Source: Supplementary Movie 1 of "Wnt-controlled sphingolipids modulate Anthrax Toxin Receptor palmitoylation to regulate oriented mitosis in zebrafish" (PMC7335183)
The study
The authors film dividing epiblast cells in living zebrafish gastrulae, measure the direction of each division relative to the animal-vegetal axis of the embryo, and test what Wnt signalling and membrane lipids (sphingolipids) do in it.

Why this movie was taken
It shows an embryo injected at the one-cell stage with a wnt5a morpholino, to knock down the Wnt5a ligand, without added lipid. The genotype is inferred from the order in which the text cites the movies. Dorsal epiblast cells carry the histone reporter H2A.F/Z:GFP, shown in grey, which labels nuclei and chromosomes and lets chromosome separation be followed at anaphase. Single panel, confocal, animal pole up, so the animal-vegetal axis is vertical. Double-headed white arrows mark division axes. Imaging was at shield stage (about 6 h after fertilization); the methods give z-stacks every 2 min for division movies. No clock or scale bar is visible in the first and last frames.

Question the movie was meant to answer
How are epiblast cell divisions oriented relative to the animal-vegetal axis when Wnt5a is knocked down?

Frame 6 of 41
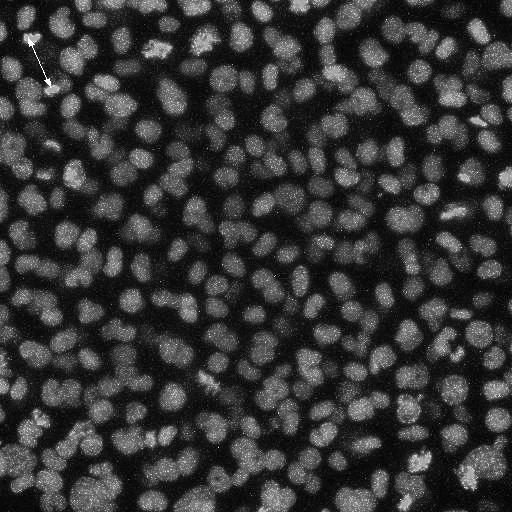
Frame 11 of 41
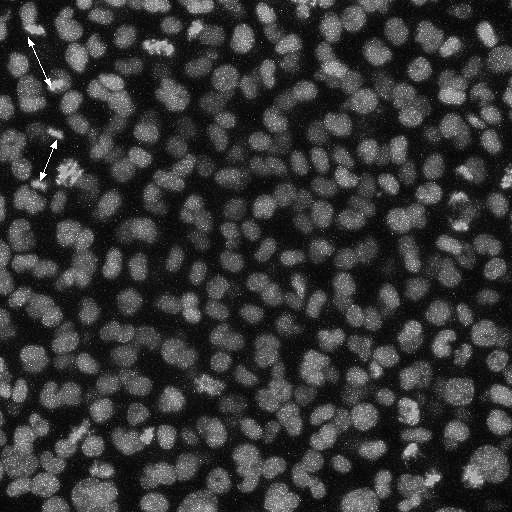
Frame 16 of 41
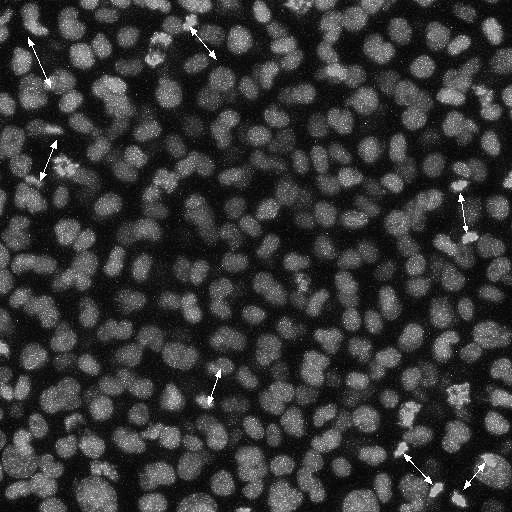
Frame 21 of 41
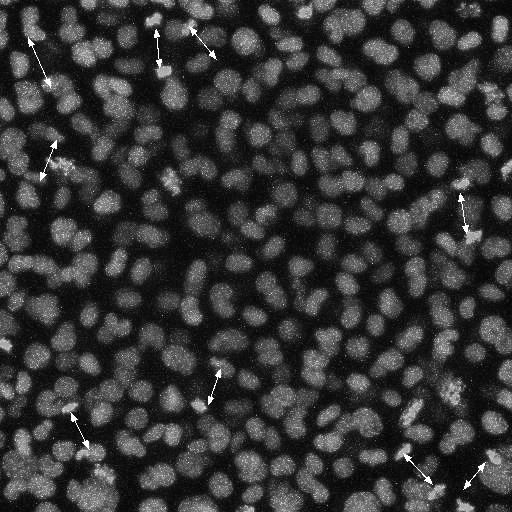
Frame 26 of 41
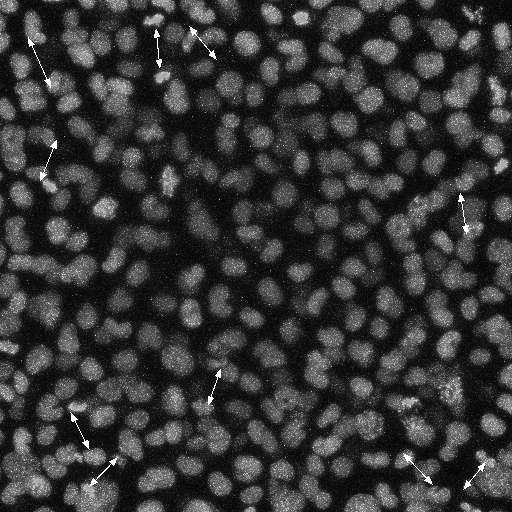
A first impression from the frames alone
Division axes change from fairly aligned to strongly oblique during the recording. Seen: the nine axes arrowed by frame 21 all lie within about 45° of animal-vegetal, whereas four of the six arrowed later lie about 57-75° off. If order were irrelevant, the four largest deviations would all fall among the last six of fifteen with chance 15/1365, about 1%, but I chose this split after looking. Inference: the orienting cue may decay, residual Wnt5a may run down, or tissue tension may change as gastrulation proceeds. A static loss of cueing would give equal scatter throughout. Position is a confounder, and two late unarrowed divisions lie near the axis.

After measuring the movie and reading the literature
Late divisions tilt more in one embryo
In one fish embryo with reduced Wnt5a, all ten early divisions that could be measured pointed roughly along the embryo's main axis while five of nine later ones did not, but this rests on few cells, on a split chosen afterwards and on one embryo, so chance is not excluded.

No second untreated wnt5a morphant was available, so the key test of this finding could not be run.

When Wnt5a is knocked down, epiblast cells should lose the cue that turns their spindles along the animal-vegetal axis. The first reader noticed that divisions marked early look aligned and those marked late look oblique. Measured from the arrows, this is accurate: 0 of 9 early axes and 4 of 6 late ones lie more than 45 degrees off. Chromosome centroids agree for the ten re-measured. The image neither rotates nor fades.

The arrows are not all the divisions. A census by eye added four with measurable axes: one early and two late near the axis, one late almost horizontal. The count becomes 0 of 10 early and 5 of 9 late (Fisher p=0.011). The rank trend drops to rho 0.36, p=0.13, while a scan over all split points gives p=0.009. The result is fragile in both directions. Leaving out the division that only starts in the last frame restores a strong trend (rho 0.60, p=0.008); leaving out the arrow cut by the frame edge, or counting one faint early plate as oblique, weakens it. Most late oblique divisions lie on the right (rho 0.80 there, -0.05 on the left), but the two halves do not differ significantly (p=0.12), and after stratifying by position the scan p is 0.019-0.03.

None of five other movies shows a time trend: wnt5b and sptlc1 knockdowns are scattered throughout, control and sphinganine-treated embryos are mostly aligned throughout. That is weak evidence against, because a movie with this many divisions would reveal the same contrast only about one time in three, and only arrowed divisions were used there.

I therefore hold that a chance order in one loosely oriented embryo is the most likely account (about 60%, inferred), a genuine loss of alignment about 20%, and a regional effect about 15%. The causes proposed, a decaying cue, residual Wnt5a or changing tension, were not tested by anything in the movie.

The paper pools wnt5a morphant divisions over seven embryos into one histogram called random, without time (Fig 2h); Supplementary Fig 2 follows single wnt5b morphant spindles over minutes, a different question. Figure and table give different n for Fig 2h, 273 and 334. Sorting the existing angles by time within each of the seven embryos would settle it.

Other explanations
1. Real loss of alignment with time in wnt5a morphants (cue decay or residual Wnt5a running down): about 20%. For: the contrast and scan values above, not an image rotation. Against: two of the last nine axes lie near vertical (f23, f41), the left half shows 1/4, no trend in wnt5b or sptlc1 loss of function (low power). No measurement of Wnt5a or of any cue.
2. Regional effect (right side differs in depth, curvature or tension): about 15%. For: 4 of 5 late oblique axes lie at x>400. Against: the 4 early right-side axes are 9-44 deg and one late is 21 deg; halves do not differ significantly (p=0.12).
3. Incomplete sampling (selective arrowing, edges, divisions leaving the focal plane): about 4% as sole cause. Four measurable divisions are unarrowed and a faint early plate vanishes without a visible anaphase.
4. Rotation, drift or bleaching: about 1%, against by checks.
5. Changing tissue strain: not tested with cell shape; tissue deformation is small and near isotropic, which gives it no support.

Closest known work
PMC7335183 (source, opened in passages): same reporter, axis and knockdown; reports random pooled orientation, with no time dependence. What would be new is only the order in time within one embryo. PMC3332010 (opened in passages): Xenopus spindles rotate in-plane through metaphase and stop at anaphase; single spindles, not early against late divisions. PMC7250581 (opened in passages): zebrafish convergence and extension, number and location of divisions in explants, not orientation over time. PMC11165716 (abstract only): stress anisotropy orients Drosophila divisions; a lead only. Searches showed no title or opening reporting a time-dependent loss of alignment in Wnt5 morphants; paywalled work was not searchable.

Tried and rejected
An automated anaphase-pair detector gave hundreds of false tracks and was replaced by a census by eye, which was not blind to time. Dropped as unmeasurable: telophase-like bars at f1 without a clear partner (452,310; 407,497; 38,410), edge divisions at (508,170) and (300,5), a compact bright body at (150,440), faint plates at (298,288) and (303,415). Arrow fragments in other movies were merged by rule and two wide blobs dropped, so those counts may be off by one or two. Unarrowed divisions in other movies were not counted. My first draft put chance at 80% and said the trend lives only on the right; a check did not support that strength and both were weakened.

